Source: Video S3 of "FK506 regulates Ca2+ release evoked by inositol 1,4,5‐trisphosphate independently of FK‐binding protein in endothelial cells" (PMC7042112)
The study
The authors image calcium in many endothelial cells at once in arteries from male Sprague-Dawley rats. They test how the immunosuppressants FK506 and rapamycin, and drugs acting on IP3 receptors and ryanodine receptors (RyR), affect calcium release from the internal store.

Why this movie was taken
It is part of the test of whether RyR contribute to endothelial calcium signals. A second-order mesenteric artery was cut open lengthwise and pinned flat (en face) with its endothelium exposed; the rest of the artery wall is still present. Cells are loaded with the calcium indicator Cal-520 (5 µM; brighter when calcium rises), shown as one raw grayscale panel. Caffeine (10 mM), a RyR activator, is added after about 60 s of baseline; the label "Caffeine Added" marks the addition. Widefield imaging, 40x objective, acquired at 10 frames per second. The file has 499 frames, so frames were probably skipped or the movie sped up; the real interval between movie frames is unsure. No clock or scale bar is mentioned.

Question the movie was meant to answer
How do the endothelial calcium signal and the tissue compare before and after caffeine is added?

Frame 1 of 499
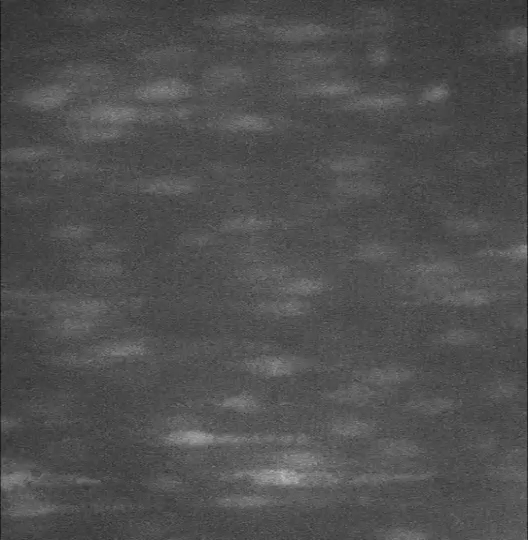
The endothelium, a single sheet of cells that normally faces the blood, is at baseline here, with most cells apparently holding cytosolic calcium low. Its cells lie side by side as parallel spindles, the alignment that flow imposes along a vessel's long axis. Cal-520 is faint in most of them and stronger in a scattered few, some of which have a bright middle and a thin tapering extension. The bright middle is probably the thick region around the nucleus, where more dye lies in the light path. One raw frame cannot tell whether the brighter cells have higher calcium or simply more dye or thickness.

In endothelium generally, IP3 opens IP3 receptors on the endoplasmic reticulum, and the released calcium drives nitric oxide production and hyperpolarization that relax the underlying smooth muscle. Whether RyR add to this release is disputed. Caffeine sensitizes RyR to calcium, so functional endothelial RyR with a filled store should give a rise in Cal-520 signal. Caffeine can also inhibit IP3 receptors and phosphodiesterases. Smooth muscle remains beneath, wrapped across the endothelial axis, and often has caffeine-sensitive stores, so the wall itself could contract and move the endothelium. No caffeine label appears yet, so this frame is the resting reference.

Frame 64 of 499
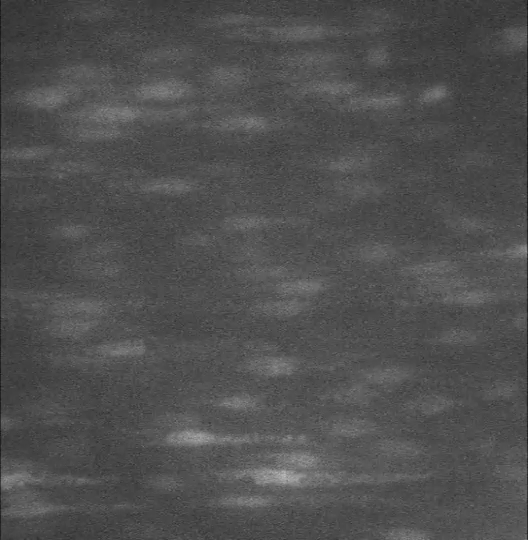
The resting endothelium releases calcium in small, local bursts while most of the sheet stays quiet. One tapering end of the brightest cell, or a neighbour lying in line with it, brightens over about three or four frames from frame 39, peaks near frame 42 and fades by about frame 50, while the cell's bright middle does not change. Earlier, a dimmer patch beside the cell with the beaded extension brightens, shifts along the cells' long axis and is gone by about frame 25. Neither signal becomes a wave through the sheet. The tissue is still and focus is steady, so these are probably real calcium rises. In other intact rat mesenteric arteries, such spontaneous local signals arise from IP3 receptors (PMC6891240), which is the likely source here, though no blocker tests it.

The bodies of the brighter cells hold their Cal-520 level, so more dye, greater thickness or sustained higher calcium suits them better than a transient. The beads also keep their pattern, so they are probably fixed structure or compartmentalized dye. The cells hold their positions, so the smooth muscle beneath is not visibly contracting or relaxing. With no caffeine label yet, this is a mechanically steady baseline in which at least a few endothelial cells can raise calcium locally.

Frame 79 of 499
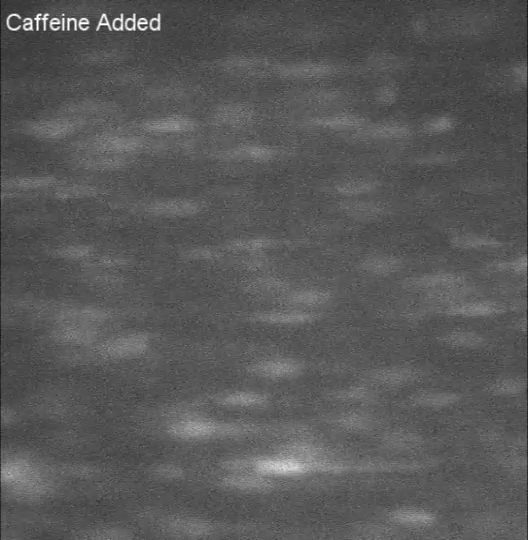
The smooth muscle beneath the endothelium is probably contracting in response to caffeine. Cells at opposite ends of the field move toward a nearly still band between them, compressing the sheet by roughly a tenth across the cells' long axes. Spacing along those axes barely changes. Smooth muscle wraps around the artery, so shortening in this direction fits its pull better than stage drift, which would move every cell the same way. The sheet is still quiet just after the label appears at frame 70, then starts to move at about frame 74. Caffeine probably opens RyR on the muscle's store, and the released calcium drives contraction, though muscle calcium is not resolved here.

The whole field dims by about 4% around the label, by the same fraction everywhere, which suggests the added solution and not calcium. It then brightens with the movement to about 11% above baseline. The sheet has narrowed by about the same fraction, so dye packed into a smaller area can account for this. Because brightening and shortening begin within about a frame of each other, a small calcium rise cannot be separated by timing. No wave crosses the endothelium. A few cells brighten and sharpen while others blur, including the cell with the beaded extension, as expected if the wall also shifts in depth.

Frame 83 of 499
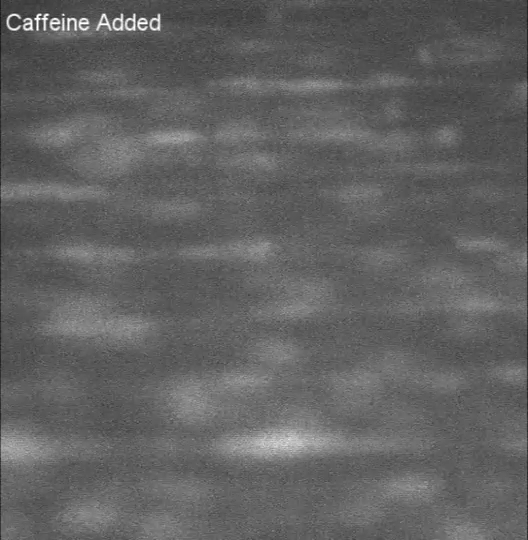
The smooth muscle is probably still shortening, drawing the attached endothelium in by roughly another tenth across the cells' long axes, while spacing along those axes changes little. The motion becomes lopsided: cells at the end farther from the brightest cell slow almost to a stop, while those around it speed up. Midfield cells reverse direction, so the nearly still band noted earlier was not a fixed anchor. Uneven muscle recruitment or yielding at the pinned edges could shift it.

Around the brightest cell, endothelial bodies blur, broaden and overlap, while some toward the opposite end form longer, sharper streaks. The sheet is therefore probably tilting or buckling in depth. In other arteries, contraction throws the inner lining into lengthwise folds, though none is resolved here.

No Cal-520 wave appears. The whole field brightens by about another tenth, matching the narrowing, so crowding of dye-loaded cells explains it without a calcium rise. The brightest cell's larger glow fits defocus and overlap. Endothelial RyR release remains neither shown nor excluded.

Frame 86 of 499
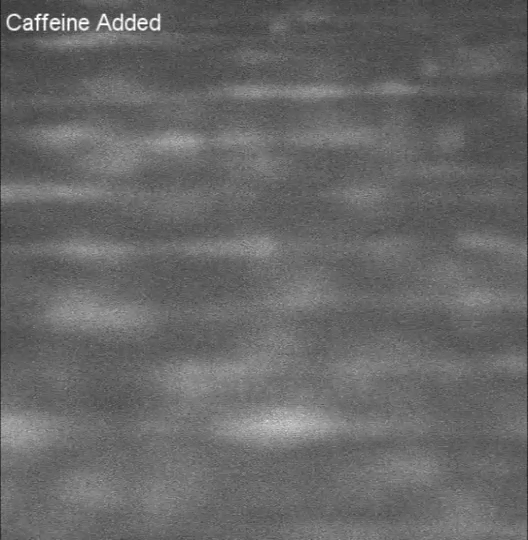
The smooth muscle is probably still shortening along most of the visible wall, drawing the endothelium in by about another 7% across the cells' long axes. Gaps between cells close by broadly similar fractions on both sides of a nearly still band, now nearer the end farther from the brightest cell. The near-stop at that end was temporary: its cells again creep inward and new ones enter view behind them, while those around the brightest cell travel faster because they lie farther from the band. Such broadly even strain suggests many muscle cells pulling together, with uneven edge attachment probably setting where the band sits.

Loss of focus deepens around the brightest cell and reaches midfield, where separate endothelial bodies merge into smears; the streak at the far end stays sharp. The sheet is therefore probably tilting or bowing further. The brightest cell's Cal-520 signal spreads and its peak dims, as defocus predicts. No wave appears, and the whole field brightens by only about 6%, no more than the narrowing predicts, though a weak endothelial rise could still be hidden.

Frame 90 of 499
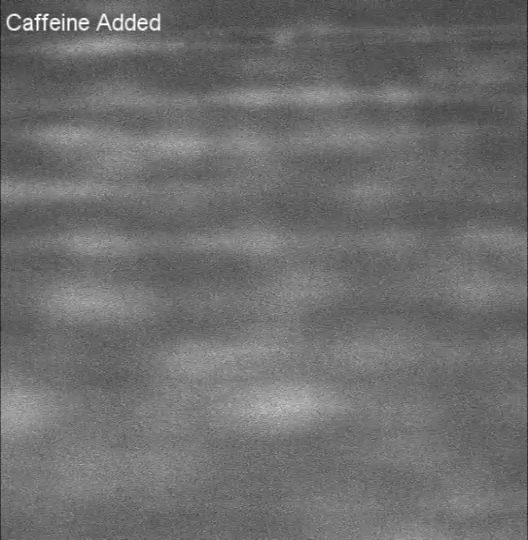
The smooth muscle is probably still contracting, shortening the attached endothelium by about another 7% across the cells' long axes. That took four frames where the last similar step took three, so the pull is easing, but the sheet has not stopped or begun to relax. Cells still converge from both sides, with the brightest cell travelling farthest. In the outermost rows at the opposite end, some gaps close by a sixth while others hardly change, so strain looks less even, perhaps because the force or edge attachment differs across the strip.

Defocus now extends beyond midfield: the long streak that had stayed sharp softens and breaks into broader patches, while a streak nearer the far edge remains comparatively crisp. The wall is therefore probably still moving in depth, with only its far edge near focus. The brightest cell's Cal-520 signal spreads and its peak fades further. The field as a whole brightens by about 6%, again no more than crowding predicts, and no wave appears. This movement increasingly limits how well a weak RyR response could be detected.

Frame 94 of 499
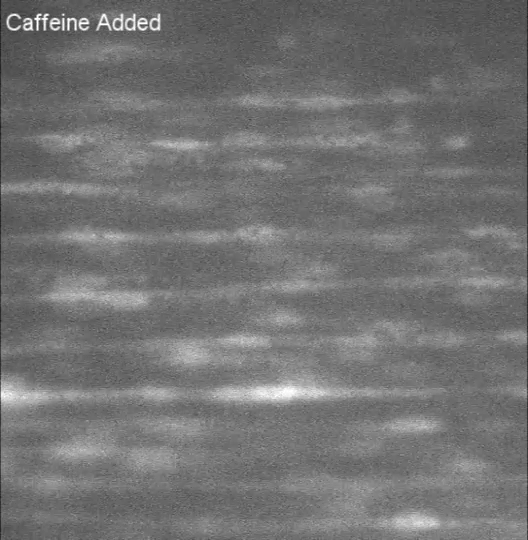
The smooth muscle is probably still contracting, but the easing continues. It shortens the attached endothelium by about another 5% across the cells' long axes, over as many frames as the last 7%. Cells still converge on a band nearer the end opposite the brightest cell.

Most endothelial bodies become distinct again within a single frame, while the sheet's inward travel shows no matching jump. A refocus by the operator is therefore more likely than a sudden recoil of the wall. The outermost row at the opposite end blurs instead, supporting a tilted or bowed sheet. Sharp, thin streaks now lie beside blurred, rounder cells, so neighbours probably sit at different depths; shallow lengthwise folds could produce this, though none is resolved directly.

The brightest cell becomes compact and intense along with focus, strengthening the view that its fading was optical. It is now brighter than before caffeine, but its peak is about twice the average field brightness, as it was at rest, so crowding with its neighbour can account for the gain. No wave spreads between cells, so the abrupt brightening is not evidence of RyR release.

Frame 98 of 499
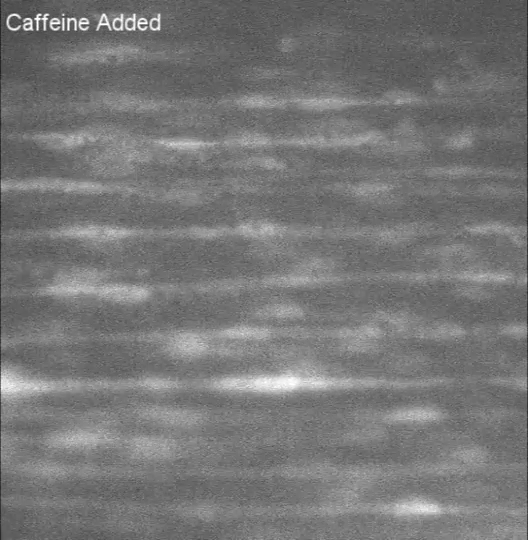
The smooth muscle is probably still contracting, but more slowly. It shortens the attached endothelium by only about 3–4% across the cells' long axes, roughly two-thirds of the previous step over the same number of frames. The muscle may be nearing the length where its force is balanced by the stretched, pinned wall, or its caffeine-released calcium may be starting to fall. The movie cannot separate these.

The remaining strain is uneven. The outermost rows opposite the brightest cell barely move, while the brightest cell and its neighbours keep travelling inward. Rows between that cell and midfield close up most, so part of the strip seems to have nearly stopped while the rest catches up.

Focus stays fairly steady, and sharp streaks still lie beside blurred cells, so the depth differences between neighbours persist. The field brightens by about 4%, in step with the narrowing. With this steadier view, the endothelium shows no Cal-520 wave and no rise beyond that crowding, though an earlier response masked by defocus remains possible.

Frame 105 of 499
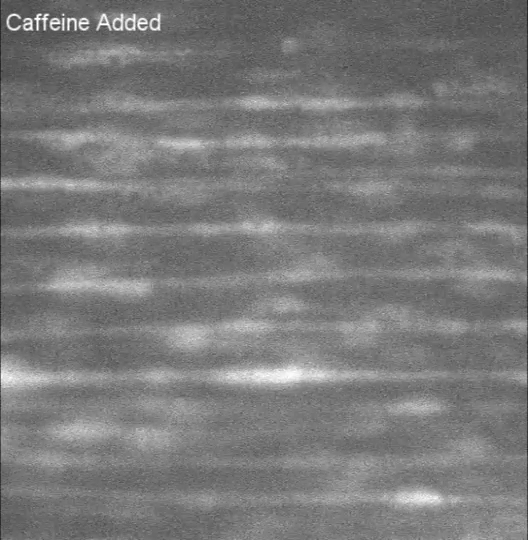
The smooth muscle is probably approaching a new, shorter length. The attached endothelium shortens by about 3% across the cells' long axes, at about half the previous rate per frame. The brightest cell shows this braking best: it does most of its inward travel early in the interval and then creeps. A smooth loss of speed with no reversal suggests that muscle force is coming into balance with the stiffness of the compressed, pinned wall. Nothing moves back outward, so the muscle is not visibly relaxing.

The rows farthest from the brightest cell keep their spacing, while those from midfield through the brightest cell's side still close up slightly. This supports the view that one part of the strip has stopped while the rest catches up.

Some streaks soften slightly, probably from residual movement in depth, but the brightest cells hold their Cal-520 intensity. The small further brightening of the field matches the narrowing. No wave appears, so there is still no sign of endothelial RyR release, although a small one could be missed.

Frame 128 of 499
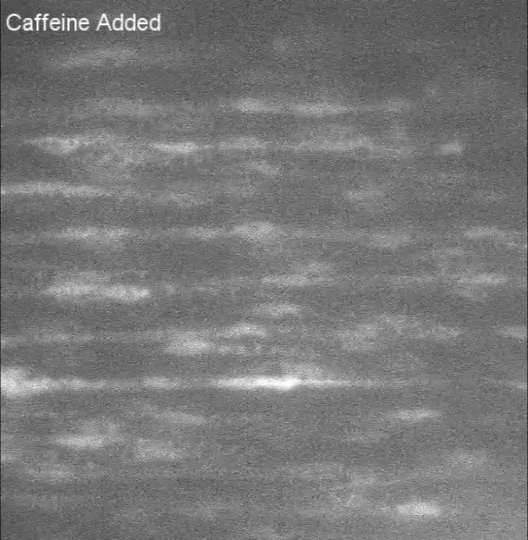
The smooth muscle has probably stopped shortening and begun to relax. The endothelium shortens by about one more percent, is shortest at about frames 108–118, and then lengthens by nearly 2% across the cells' long axes. Rows around and beyond the brightest cell move outward fastest, while the opposite end shifts only slightly in the same direction. That gradient points to re-lengthening plus a small shift of the strip, not drift alone. Along the cells' axes, spacing hardly changes.

Caffeine contractions of smooth muscle are typically brief because the store empties and calcium is pumped away. Phosphodiesterase inhibition could add relaxation, and the pinned wall would pull the muscle back out.

As midfield comes back into focus, a row of beads resolves beside one cell. It keeps its pattern once visible, so it is probably structure or compartmentalized dye. Cells at the end opposite the brightest cell dim and blur. The field's brightness peaks at about frame 111, close to the shortest length, and then falls with re-lengthening, so it follows crowding. No Cal-520 wave appears, even with the clearer midfield view.

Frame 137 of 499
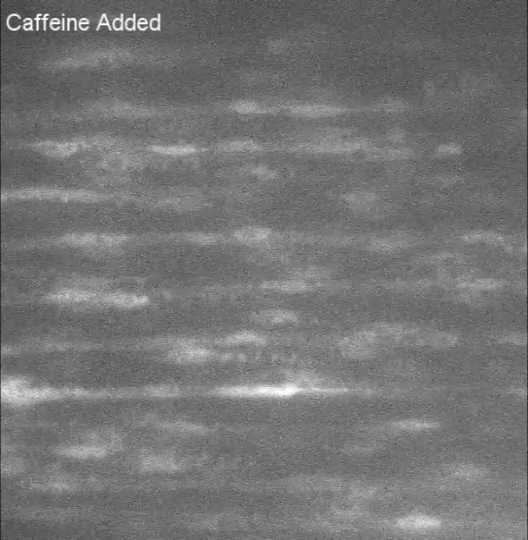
The smooth muscle is probably relaxing further. The attached endothelium lengthens by about another 2–3% across the cells' long axes, while spacing along those axes hardly changes. The end opposite the brightest cell moves little and displacement grows steadily away from it, which strengthens the case for re-lengthening over drift. Gaps widen most beyond the brightest cell, so the side that was last to finish shortening now gives way most. Relaxation is only about a tenth as fast per frame as the fastest contraction, and most of the shortening remains. Calcium removal and slow crossbridge detachment would produce such a gradual release, with the stretched, pinned wall supplying the outward pull.

The midfield beads keep their pattern as the row travels with its neighbours, supporting fixed structure over moving calcium. Focus is steady enough here to show that endothelial Cal-520 signals largely hold, with no wave or coordinated rise; slight dimming in a few cells is within what depth changes and easing crowding could cause.

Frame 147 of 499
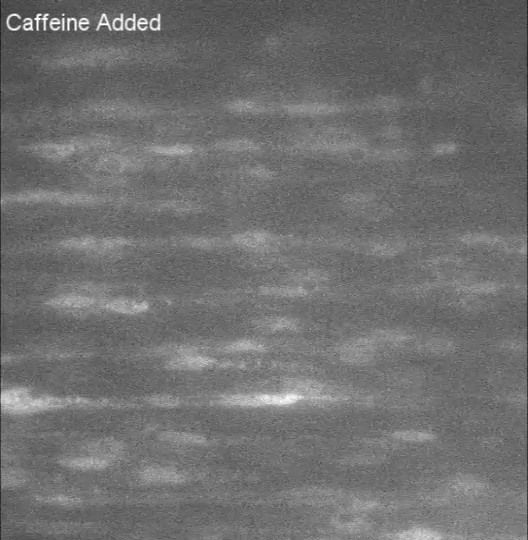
The smooth muscle is probably still relaxing, at a slightly faster pace, letting the attached endothelium lengthen by about another 3–4% across the cells' long axes. The sheet now opens slightly to both sides: cells opposite the brightest one edge outward, while displacement grows through midfield and beyond the brightest cell. Such divergence cannot be drift. Gaps widen in midfield as well as beyond the brightest cell but hardly change between them, so relaxation or wall stiffness remains patchy. Compounding the earlier steps, the tissue has regained only perhaps an eighth of its shortening. This suggests slow force loss, with residual muscle calcium or slowly detaching crossbridges still opposing the wall's recoil.

The brightest cell's Cal-520 peak dims modestly, and cells at the opposite end fade, while some beyond the brightest cell sharpen. A continuing change in tilt, with crowding now easing, could explain this mixed pattern, although a small calcium fall or bleaching is possible. No wave or coordinated endothelial rise appears.

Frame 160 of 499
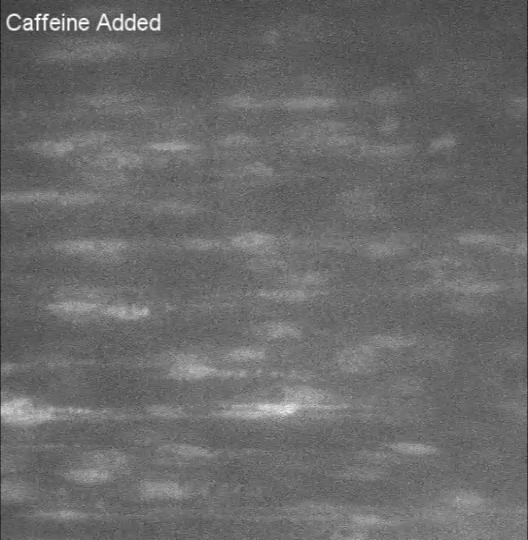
The smooth muscle is probably relaxing steadily, slightly faster than before, letting the attached endothelium lengthen by about another 5–6% across the cells' long axes. The sheet now opens clearly in both directions from a nearly still band between midfield and the end opposite the brightest cell, roughly retracing the earlier convergence. Spacing along the cells' axes barely changes. Gaps that had hardly moved, between midfield and the brightest cell, now widen about as much as those beyond it, so relaxation has spread more evenly through the strip. Compounding the steps, perhaps a fifth of the shortening is recovered. Falling muscle calcium and detaching crossbridges, with recoil of the pinned wall, remain the likely causes.

The brightest cell's Cal-520 signal separates into fine parallel streaks and more beads resolve in other cells, probably because focus shifts and overlapping neighbours spread apart. No wave or coordinated endothelial rise appears as the tissue re-lengthens.

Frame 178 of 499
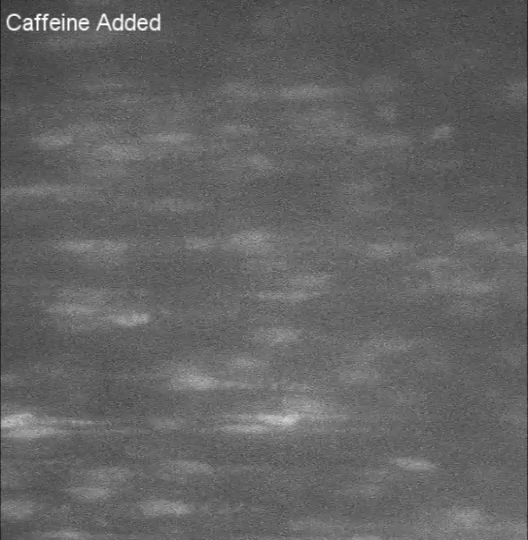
The smooth muscle is probably relaxing at the same or a slightly faster pace. The attached endothelium lengthens by about 8% across the cells' long axes, while spacing along those axes stays constant. Cells move away from a nearly still midfield band in both directions, and displacement grows with distance from it. Gaps widen by very different fractions from row to row, so the lining re-spreads unevenly. Perhaps a third of the shortening is now recovered. The lack of slowing suggests that the wall has not reached a new balance. Muscle calcium is probably still falling and crossbridges detaching, while the pinned wall recoils.

The bright cell at the edge of the field opens into two parallel Cal-520 streaks as the wall lengthens. Two separate cells lay there at rest, so its earlier compact glow probably came from neighbours crowded or folded together. Many cells dim and blur midway, then some partly sharpen; the midfield beads fade with focus. Movement in depth and easing crowding best explain this, although bleaching or a small calcium fall could contribute. No wave or coordinated rise appears.

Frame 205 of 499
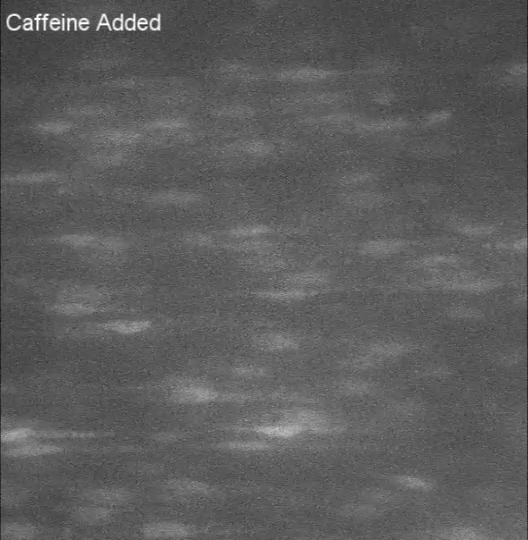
The smooth muscle is probably still relaxing at a nearly constant pace, letting the attached endothelium lengthen by about 10% across the cells' long axes. Cells keep moving apart from a nearly still midfield band, and displacement generally grows toward both ends. About half of the shortening has now been recovered. No plateau has appeared, so wall recoil probably still exceeds the remaining muscle force.

Locally, the lengthening is patchy. The two streaks at the edge of the field and the paired streaks around the brightest cell separate by roughly half again, far beyond the tissue average, while some neighbouring rows barely spread. Shallow lengthwise folds in the lining are probably opening, though patchy muscle relaxation could also contribute.

Many cells dim and blur, then sharpen together while lengthening continues, so a focus change best explains their Cal-520 signal. A beaded extension beside the edge cell becomes visible again and keeps its pattern, supporting fixed structure. No wave or coordinated endothelial rise appears.

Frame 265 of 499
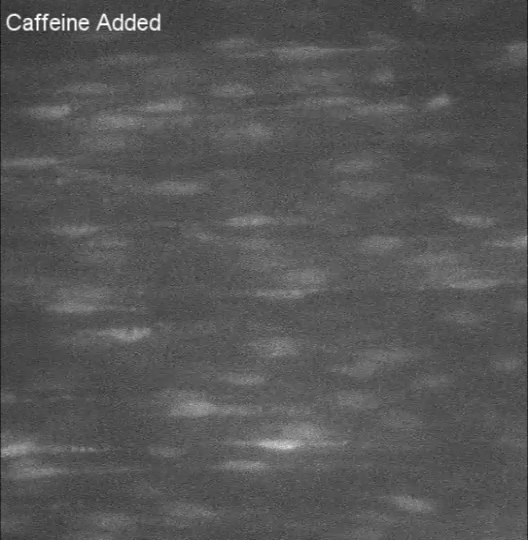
The smooth muscle is probably still relaxing, but the release is now slowing. The attached endothelium lengthens by about 10–11% across the cells' long axes, over more than twice as many frames as the previous 9%. The brightest cell does most of its outward travel in the first half of the interval and then eases, with only a milder easing at the opposite end. Cells still part from a nearly still midfield band, and spacing along their axes barely changes. Roughly two-thirds to three-quarters of the shortening is now recovered. Weakening muscle force and wall recoil are probably approaching balance near the resting length.

The paired streaks around the brightest cell and at the edge of the field separate by another third or so, while some nearby rows hardly spread, which supports the idea of opening lengthwise folds.

Many cells briefly blur, then sharpen together, and the brightest cell's Cal-520 signal becomes compact and intense as its neighbours also sharpen. Better focus and less overlap can explain this. No wave or coordinated endothelial rise appears.

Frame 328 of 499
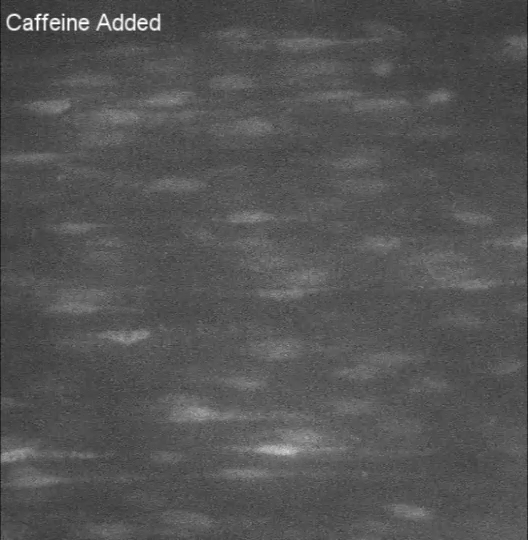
The smooth muscle is probably approaching its resting length. The attached endothelium lengthens by only about 4% across the cells' long axes, less than half the previous gain over a similar number of frames. The brightest cell covers about half its outward travel in the first third of the interval and then creeps, while the opposite end spreads more steadily. Compounding the steps, roughly four-fifths of the shortening is recovered, so little force probably remains to oppose the recoil of the pinned wall. This return despite the earlier caffeine addition suggests that muscle calcium was not held high, although caffeine washout or phosphodiesterase inhibition could also contribute.

The brightest cell and the streak beside it still separate by more than the tissue average, so lengthwise folds may still be flattening.

Endothelial Cal-520 signals stay largely steady, with slight softening in the brightest cell and the beaded extension that residual focus drift can explain. No wave or coordinated rise appears in this slower, clearer phase, but a response during the defocused contraction cannot be excluded.

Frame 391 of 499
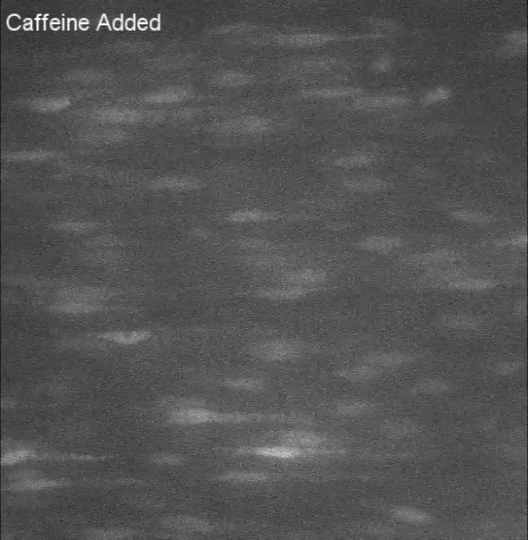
The smooth muscle has probably almost finished relaxing. The attached endothelium lengthens by only about 1.5% across the cells' long axes, less than half the previous gain over the same number of frames, and spacing along those axes holds. Cells still creep apart from a nearly still midfield band, with displacement growing fairly evenly toward both ends, so this is residual re-lengthening and not drift. Compounding the steps puts recovery somewhere between four-fifths and nine-tenths. Such a slow tail could be the passive, viscoelastic recoil of collagen and elastin in the pinned wall, or the last attached crossbridges letting go; the movie cannot separate these.

Rows around the brightest cell now spread at close to the tissue average, so any lengthwise folds there have probably mostly flattened.

Endothelial Cal-520 shows no wave or coordinated rise. The brightest cell and several others soften or dim slightly, which small focus drift or bleaching could explain. The quiet sheet therefore still gives no sign of a delayed RyR response to caffeine.

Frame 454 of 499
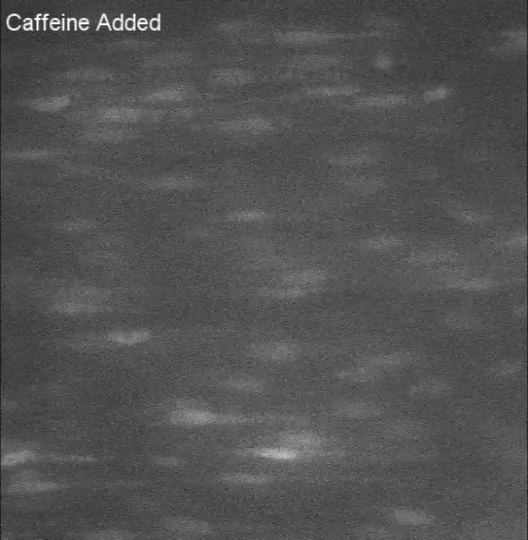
The smooth muscle is probably in the last, very slow part of its relaxation. The attached endothelium lengthens by only about 1% across the cells' long axes, compared with about 1.5% over the same number of frames before. Cells near both ends still edge outward by similar small amounts while midfield stays almost still, so this is residual re-lengthening and not drift. Passive creep of the pinned wall or a little remaining muscle tone could each produce it. No second contraction follows; if caffeine is still present, the muscle's store may stay too depleted to drive one, but the bath concentration is unknown.

The endothelium remains quiet. The brightest cell and several others end slightly softer or dimmer, with changes close to the flicker, as expected from small focus shifts or bleaching. No Cal-520 wave or coordinated rise appears, so this late phase still shows caffeine moving the tissue without a detectable endothelial calcium response.

